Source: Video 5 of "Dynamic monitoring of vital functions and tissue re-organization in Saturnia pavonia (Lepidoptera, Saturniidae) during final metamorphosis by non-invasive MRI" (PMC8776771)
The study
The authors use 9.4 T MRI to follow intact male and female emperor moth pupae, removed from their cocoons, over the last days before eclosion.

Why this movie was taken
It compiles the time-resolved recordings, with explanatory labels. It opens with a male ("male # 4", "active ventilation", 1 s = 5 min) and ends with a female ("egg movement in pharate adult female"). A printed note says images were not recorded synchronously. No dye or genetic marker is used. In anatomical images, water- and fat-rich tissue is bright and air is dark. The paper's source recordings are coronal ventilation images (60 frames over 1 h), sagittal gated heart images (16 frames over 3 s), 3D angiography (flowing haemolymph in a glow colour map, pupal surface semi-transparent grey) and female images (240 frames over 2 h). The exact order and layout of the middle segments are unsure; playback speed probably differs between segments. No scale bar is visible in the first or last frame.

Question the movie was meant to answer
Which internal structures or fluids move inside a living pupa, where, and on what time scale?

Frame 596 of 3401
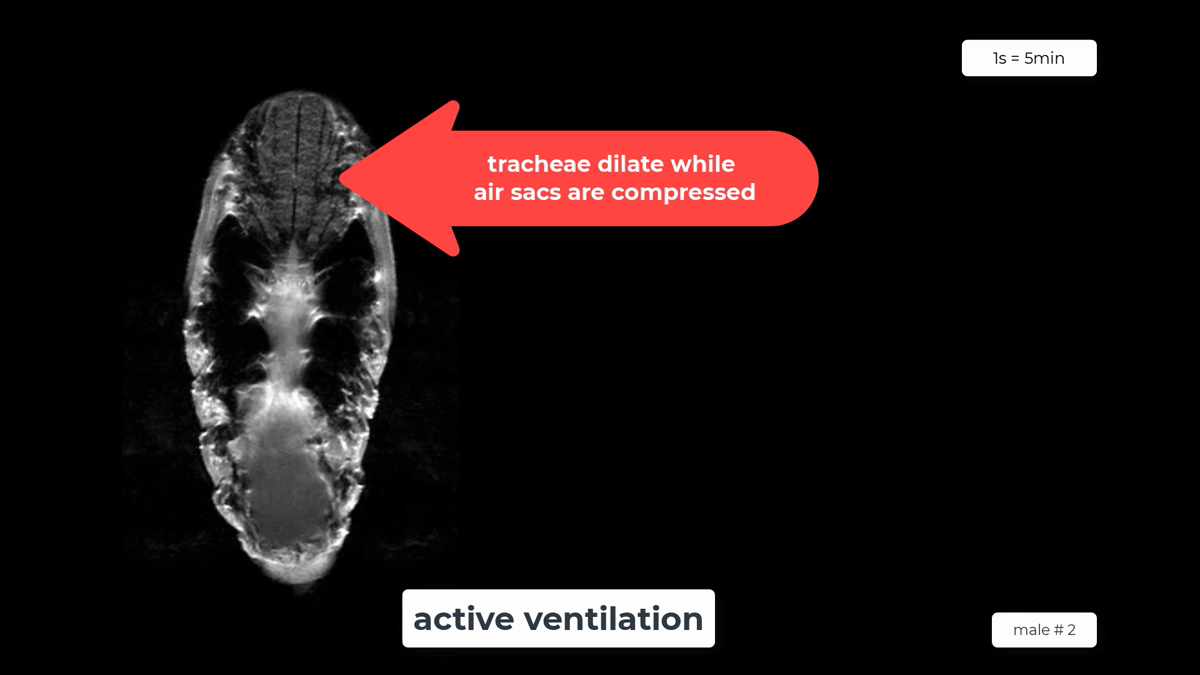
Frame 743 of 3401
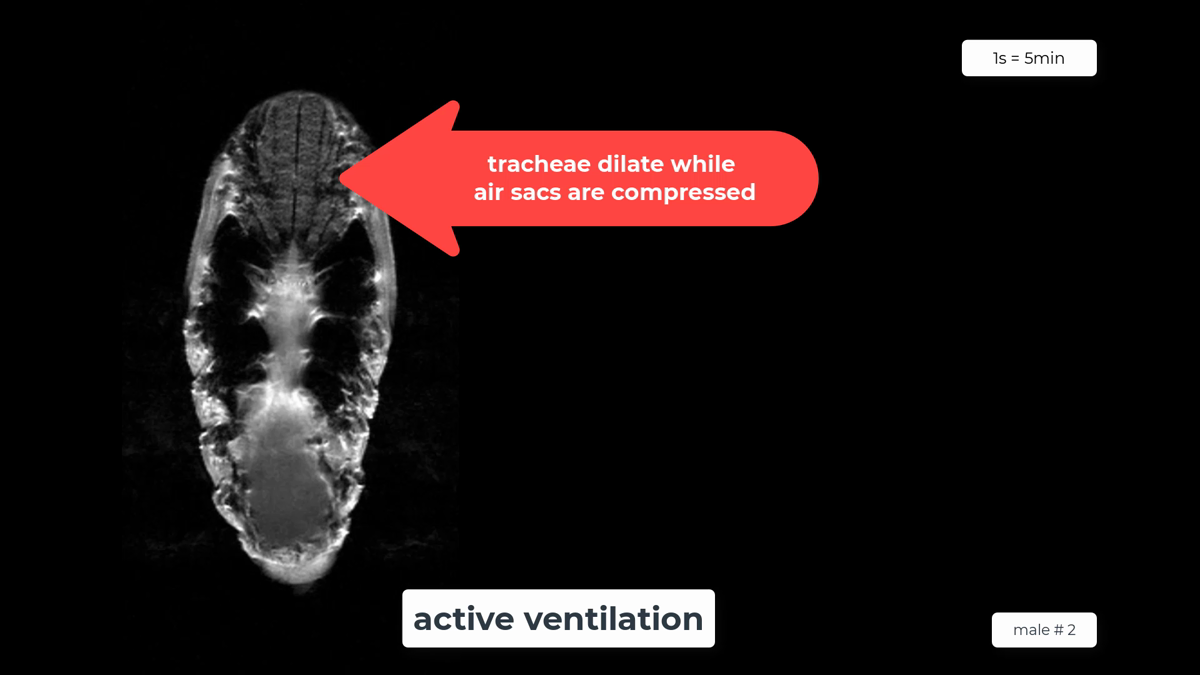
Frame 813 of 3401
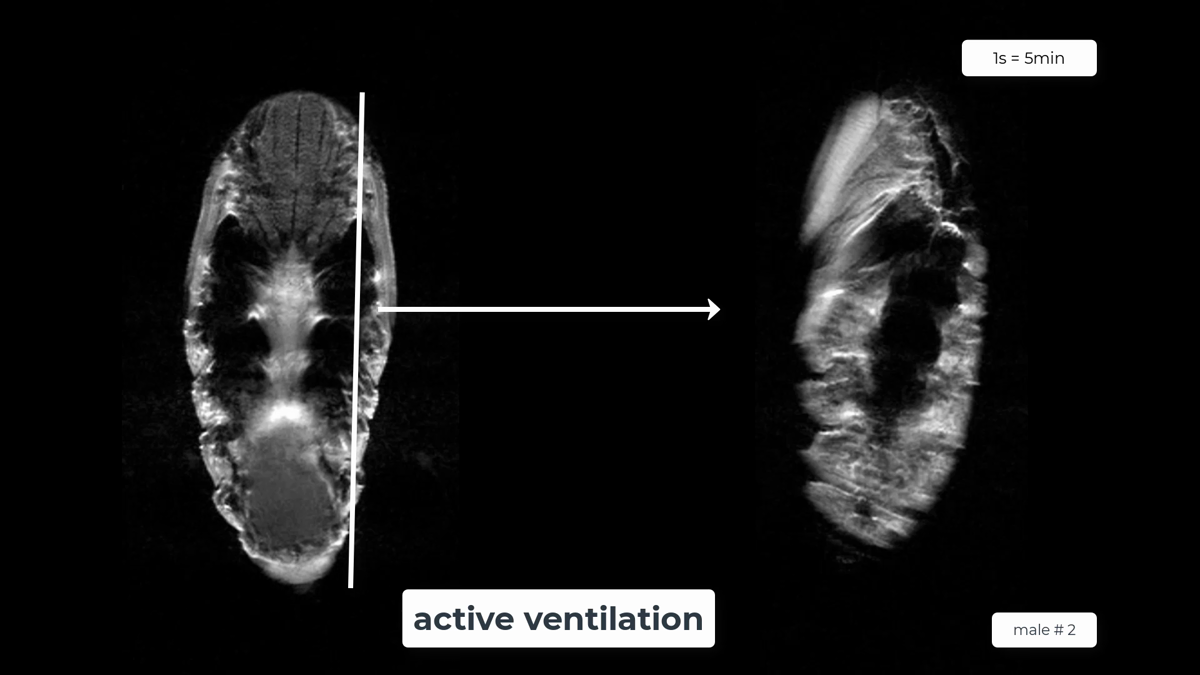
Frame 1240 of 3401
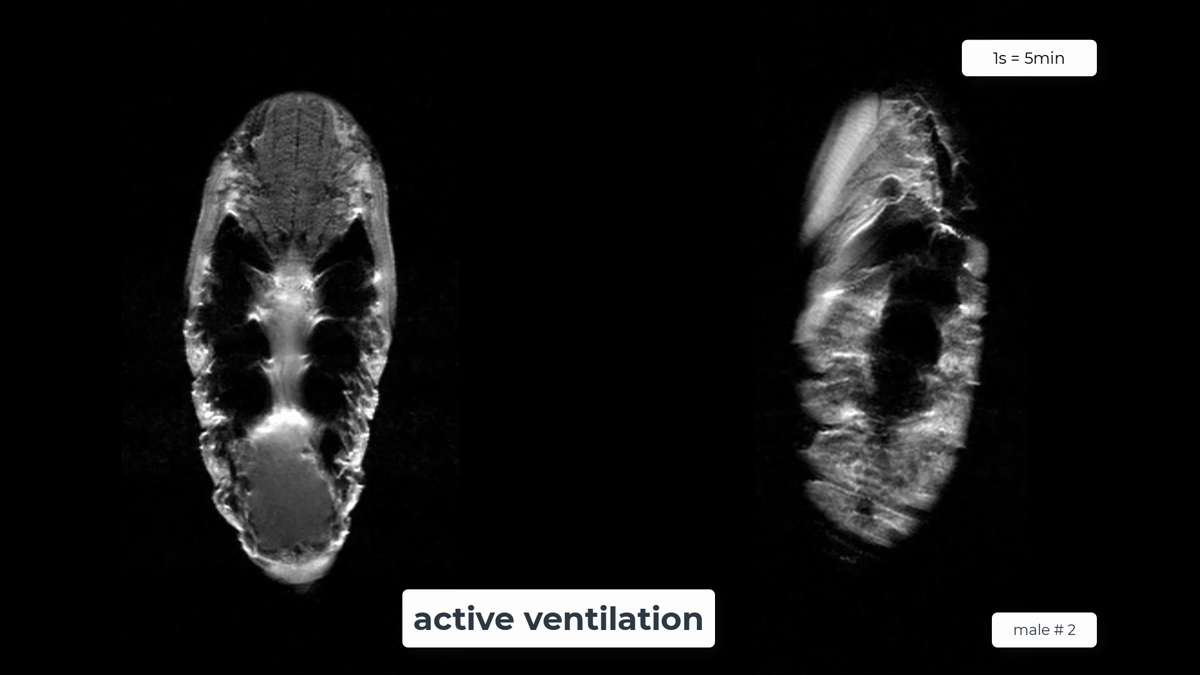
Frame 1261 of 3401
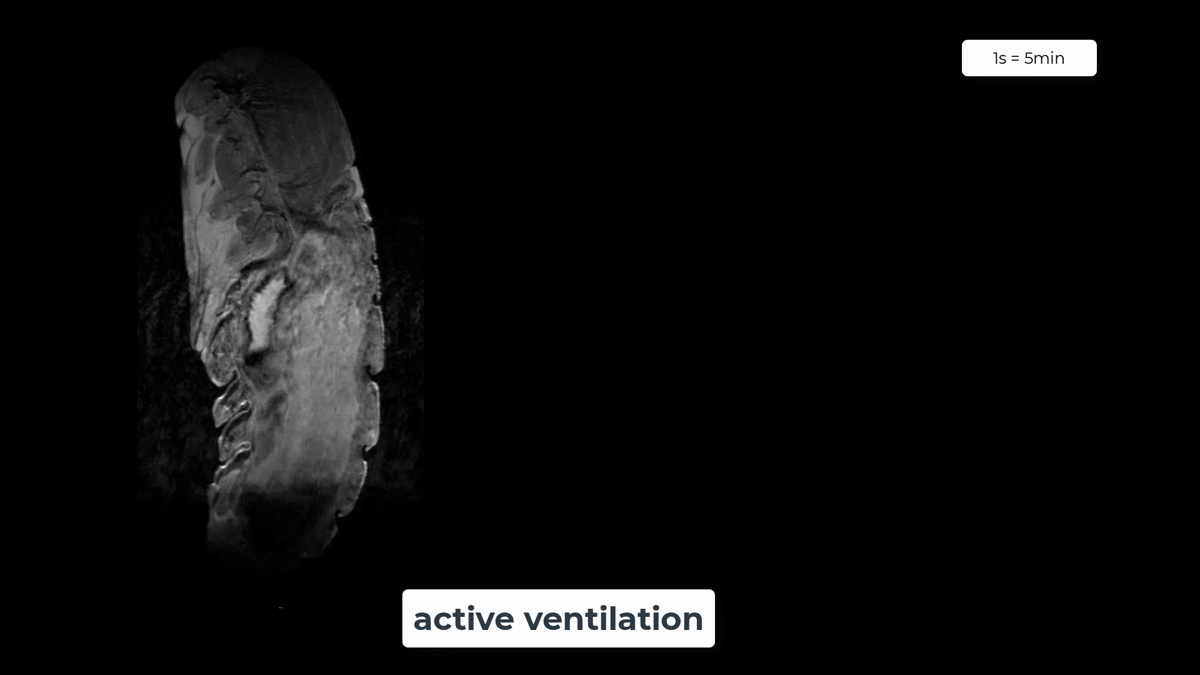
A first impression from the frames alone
Thoracic tracheae widen with each full abdominal sac compression, hardly respond to a partial one, and narrow before the sacs have reopened. In each full bout of the hour the rear compartment spreads into the hindmost air pockets while the midline and side tracheae turn darker and broader (596, 743). At rest they are thin (583, 680). The one weak, mostly one-sided filling leaves the midline trachea almost unchanged. In 813 the thoracic tubes are already thin while haze still covers the hind sacs. A simple closed syringe would give a graded, simultaneous response. A threshold with early release suggests gated transfer, for example a spiracle or tracheal valve opening, or haemolymph returning to the thorax before the sacs refill. The threshold rests on one partial case, and a tissue shift through the slice could mimic widening.

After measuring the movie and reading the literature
Chest air tubes darken as belly sacs compress
In one male moth pupa scanned for an hour, the air tubes between the flight muscles darkened in the same one-minute scans as all five full squeezes of the rear air sacs, and a separate threshold or early release was not demonstrated.

The main limit comes first. Each image took about a minute, so a scan caught during a change may mix two states. A valve that opens within seconds cannot be tested here, and a straight relation is weaker evidence against it than it looks.

Inside this male emperor moth pupa a slow internal contraction lifts the gut into the rear air sacs. Supplementary Video 1 holds all 60 scans of the hour, whereas the compiled movie as decoded shows 25 on a loop. In five of five full squeezes the tubes between the flight muscles darken in the same scans. Midline contrast doubles, from 0.28 to 0.56, while measured width grows about 7%, so this is better described as darkening than widening.

The proposed threshold is not supported for the hind abdomen as a whole: thorax follows abdomen with r=0.998 and a best threshold of zero. Four scans show partial filling outside full squeezes. The thorax responds above noise in all four, but the midline tube alone in only one. Early release can be examined in only two of five squeezes, and in both the thorax and whole abdomen are equally half-way.

Some measurements favour the first reader. Against the right hindmost pocket alone, a threshold near 0.3 fits better than a line. That pocket reopens late, and in three scans is about 40% filled with little thoracic response. In the weak squeeze the midline tube darkens without broadening. A simple acquisition simulation could imitate scan 43's faint tube, but not the pocket's excess, and depended on an unknown line order.

Two further males also show same-scan coupling, but not the same proportionality. In male 4 the thorax runs ahead at low filling; in male 5 one of two regions suggests a threshold. In the sagittal view of male 2, one of 25 scans shows thoracic change with the abdomen near rest. The straight-line claim is therefore limited to one male and one slice.

The cause of darkening is untested. Air moving forward is the authors' reading and remains the likeliest. Muscle texture, however, changes strongly between states, and a large lateral lumen keeps its half-maximum radius, so tissue moving through the slice is still possible.

The paper already reports the simultaneous coupling and labels it in Figure 4A. What is added is a measurement of it, and no demonstrated threshold or early release. A single abrupt loss of a bright patch beside the right flight muscle at scans 50-51 is a separate lead.

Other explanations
1) Valve or spiracle with threshold and early release. Needed tests: faster imaging, spiracle video, pressure; none can be run here. For: right-pocket hinge 0.28-0.36, male 5 hinge in 1 of 2 regions, midline tube silent in 3 of 4 partial scans. Against: whole-abdomen hinge 0.00-0.02, no lag, male 4 behaves the opposite way. Probability 0.12.
2) Tissue moving through the 0.75 mm slice. Needed test: 3D imaging, not available. For: muscle texture correlates 0.93-0.96 within a state but 0.08-0.48 across states; a large lumen in the sagittal view keeps about 10 px half-maximum radius, although a fixed threshold gave a larger area, about 200 versus 140 px. Against: in-plane shift only about 0.2 px. Not excluded; 0.3 as main cause.
3) Haemolymph leaving the thorax rather than air arriving: same picture, untested.
4) Gain or display change: sediment, tail and wing-sheath means change 0-2%; rejected.

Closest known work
Nearest: PMC8776771 (source, opened): same animal and same simultaneous coupling, qualitative. What is left as new is only the measurement in this one male: near-linear, zero-lag at 1 min, with a lagging right pocket. PMC3061581 (Hallock 2008, passages opened): Manduca pupal MRI shows air-sac compression and haemolymph temporarily in the same volume; no thoracic tracheal readout in the passages seen. PMC11418177 (Wasserthal and Cloetens 2024, passages opened): thoracic-abdominal air-sac pumping in flying adult hawkmoths; different stage and mechanism. PMC6465363 (abstract only): pressure compartments in a beetle. PMC3931798 (abstract only): Junonia pupal wing imaging, apparently the study the source cites.

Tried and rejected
Tested and not supported for the whole hind abdomen: threshold, lag, rising-falling difference. Not rejected: a hinge against the right pocket alone. Gain change rejected; through-slice motion not rejected. A 'control' muscle column rose in bouts because it lies near another tube, so it is not a control. A first male 4 score was corrupted by an overlay line (r=0.47) and redone; a first male 5 score (r=0.92) used a different template. One sagittal scan (position 17) failed lumen segmentation and is also the outlier in thorax score.

